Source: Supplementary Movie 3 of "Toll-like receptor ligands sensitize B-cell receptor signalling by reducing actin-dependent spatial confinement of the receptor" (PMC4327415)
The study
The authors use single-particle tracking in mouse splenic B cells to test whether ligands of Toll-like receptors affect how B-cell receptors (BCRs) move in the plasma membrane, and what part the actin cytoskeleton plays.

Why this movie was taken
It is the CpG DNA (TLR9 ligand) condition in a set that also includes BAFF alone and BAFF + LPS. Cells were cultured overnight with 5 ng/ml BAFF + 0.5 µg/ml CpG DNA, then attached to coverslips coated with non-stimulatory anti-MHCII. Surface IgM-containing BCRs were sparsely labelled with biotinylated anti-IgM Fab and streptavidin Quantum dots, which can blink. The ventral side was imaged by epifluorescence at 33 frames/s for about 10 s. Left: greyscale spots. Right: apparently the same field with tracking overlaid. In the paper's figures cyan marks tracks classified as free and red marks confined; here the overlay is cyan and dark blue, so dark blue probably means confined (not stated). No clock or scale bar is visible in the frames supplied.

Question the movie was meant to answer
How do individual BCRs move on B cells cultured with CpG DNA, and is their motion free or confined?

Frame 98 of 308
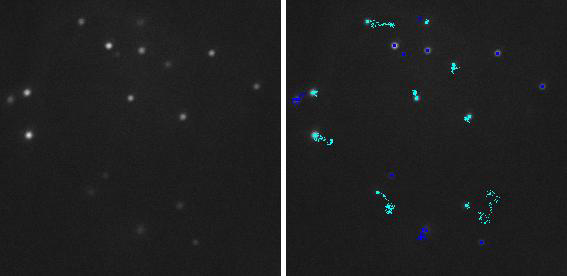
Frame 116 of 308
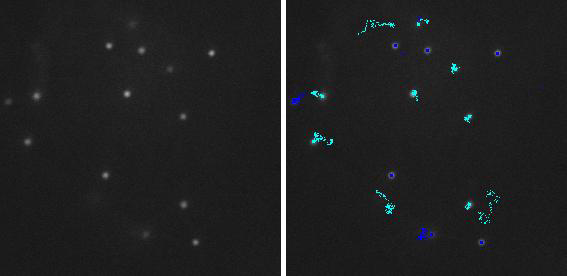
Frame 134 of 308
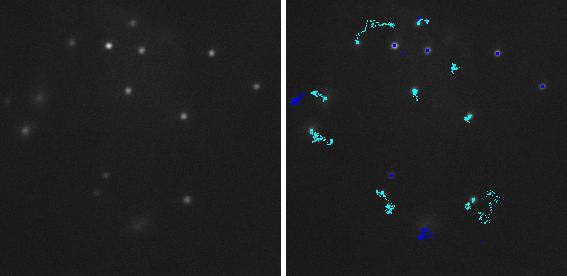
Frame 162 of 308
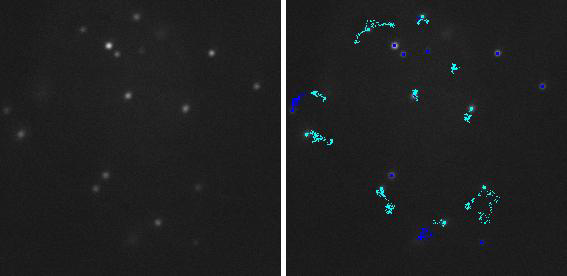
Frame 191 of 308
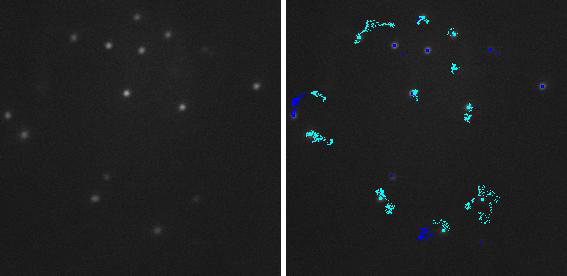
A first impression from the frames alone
A free BCR shuttles along one narrow bent corridor instead of spreading sideways. Seen: by about frame 134 this receptor has drawn an L-shaped path several spot widths long. It then goes back, out again (about frame 193) and back once more (about frames 255 to 299). Its marks thicken the same narrow band, and little new membrane is added sideways. Established: unobstructed two-dimensional diffusion should widen the explored area in all directions. Inference: the receptor may be held in a quasi-linear lane between actin bundles, along a membrane fold, or along a cell edge that curves out of focus. My notes used each retrace only as evidence against transport; the repeated passes together suggest a lasting channel. One short trajectory can look linear by chance.

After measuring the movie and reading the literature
One B-cell receptor reused a narrow membrane strip
A single B-cell receptor drawn as freely moving ran back and forth along one thin strip of membrane, more narrowly than simulated random wandering, but only one receptor in one cell did this clearly and the movie cannot show what makes the strip.

Untested first: nothing in this movie shows membrane shape or F-actin, so the cause of the lane is inference. I also did not run a null in which diffusion varies with time or place, or the authors' own classifier.

The question was whether a receptor drawn as 'free' on a CpG DNA-treated B cell runs in a lane. I re-tracked it from the raw panel. In 1 of 9 mobile tracks in this movie, this one, a large narrow strip is reused. Between about frames 98 and 235 the receptor switches ends four times in a strip almost five times longer than wide, whose centre moves less than half a pixel. None of 3,000 matched free tracks contained so narrow a reused segment, nor did 2,000 tracks beside a reflecting wall; steps across the strip are also smaller than along it, beyond what selection gives. Displacement across levels off while that along grows.

Several measurements cut the claim down. Overall elongation is ordinary (p=0.11). The far right arm is not revisited. At the bend the receptor moves equally in all directions, and late in the movie it fills new membrane. So there is no single bent corridor, only one lasting arm. Along-lane displacement grows faster than linearly, so some directed movement is not excluded.

Repetition is weak. No other movie showed a lane of this size. Smaller ones passed the scan in 5 of 12 LPS tracks and 2 of 8 latrunculin tracks, but only 2 and 2 also had strong step anisotropy, and links were not checked by eye. Since 8 of 32 tracks overall reject the Brownian null, that null may be too simple. BAFF and LPS + latrunculin movies had too few mobile tracks.

A ridge or ruffle base is my leading guess, at 40%, because CpG cells carry large ruffles and spots blur and dim slightly in the lane. An actin lane, at 30%, is nearly as good; small lanes under latrunculin weaken it only a little. A cell side seen in projection would need a slope of about 75 degrees, and spot width does not change across the lane.

The authors knew of linear trajectories: Methods treat them, and a supplementary legend says linear and undetermined tracks, under 5%, are not shown. I found no account of a retraced lane in the figures or passages opened. This is a new case of known one-dimensional confinement, resting on one receptor. Next: scan many cells with actin and membrane imaged together, with and without latrunculin.

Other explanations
(1) Lane between actin bundles, about 30%. For: actin-limited BCR diffusion is the paper's theme, and sideways confinement is what a lane predicts. Against: small lanes also pass the scan in 2 of 8 tracks in a latrunculin movie, but they are smaller, unchecked, and latrunculin need not remove all actin, so this is weak.
(2) Steep cell side seen in projection, about 15%. For: the lane is towards the dim margin; some global foreshortening can reproduce it (factor 0.25, p=0.12). Against: p=0.0075 at 0.35 and 0 of 400 at 0.5; no width change across the lane; glow declines smoothly with no edge there; no tangential bias among 23 mobile tracks here (p=0.73). Limit: foreshortening was simulated over the whole track, not only locally, and the cell centre was estimated from tracks.
(3) Chance or mixed diffusion, about 10%. For: elongation alone p=0.11; explored area only p=0.025; lane chosen after seeing it; 9 tracks in this movie and 32 in all were scanned; 8 of 32 reject the Brownian null, so that null may be too simple. Against: 0 of 3,000, and step anisotropy beyond the selection null.
(4) Directed transport, about 5%. For: in-lane along-axis MSD grows faster than linearly (2.09 at lag 1, 34.8 at lag 10), though selection of passes could cause this. Against: direction reverses repeatedly.
(5) Tracking or label artefact, under 3%: raw tracking agrees with the overlay. The automatic linker did split this track at frame 209.

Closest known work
Nearest opened: PMC4327415 (source): has a 'linear' track class and actin-limited BCR diffusion; what is left is one track drawn as free whose path is locally one-dimensional and reused. PMC5595841 (opened, passages): Qdot versus Cy3 tracking of BCRs, with latrunculin; returned passages cover confinement radii and state switching, not lanes. PMC5077179 (opened, passages): myosin 10 diffuses in two dimensions at the membrane, then moves in one dimension along filopodia; similar drop in dimension, but a motor and directed. PMC5575107 (abstract opening only): neutrophil micro-ridges, no receptor tracking. From memory, not opened: Jaqaman et al. on CD36 moving in linear regions set by the cytoskeleton in macrophages; cited by the source for its methods, not returned by search. Searches on BCR topography and quasi-one-dimensional diffusion gave no match.

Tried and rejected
Whole-track elongation: ordinary (p=0.11). Narrow right arm (x>90, step ratio 2.15): its far part is crossed once, so not a lasting lane. Rim geometry for all tracks: no tangential bias in CpG (p=0.73) or LPS (p=0.79); bias in BAFF + latrunculin (0.34, p=0.007), so rim shape may explain lanes there. An impression from the scan that CpG lanes run tangentially did not hold for all mobile tracks. Size: no scale bar; with an assumed 16 um camera pixel and the x240 magnification in Methods, the lane SD would be about 60 nm, an inference only.

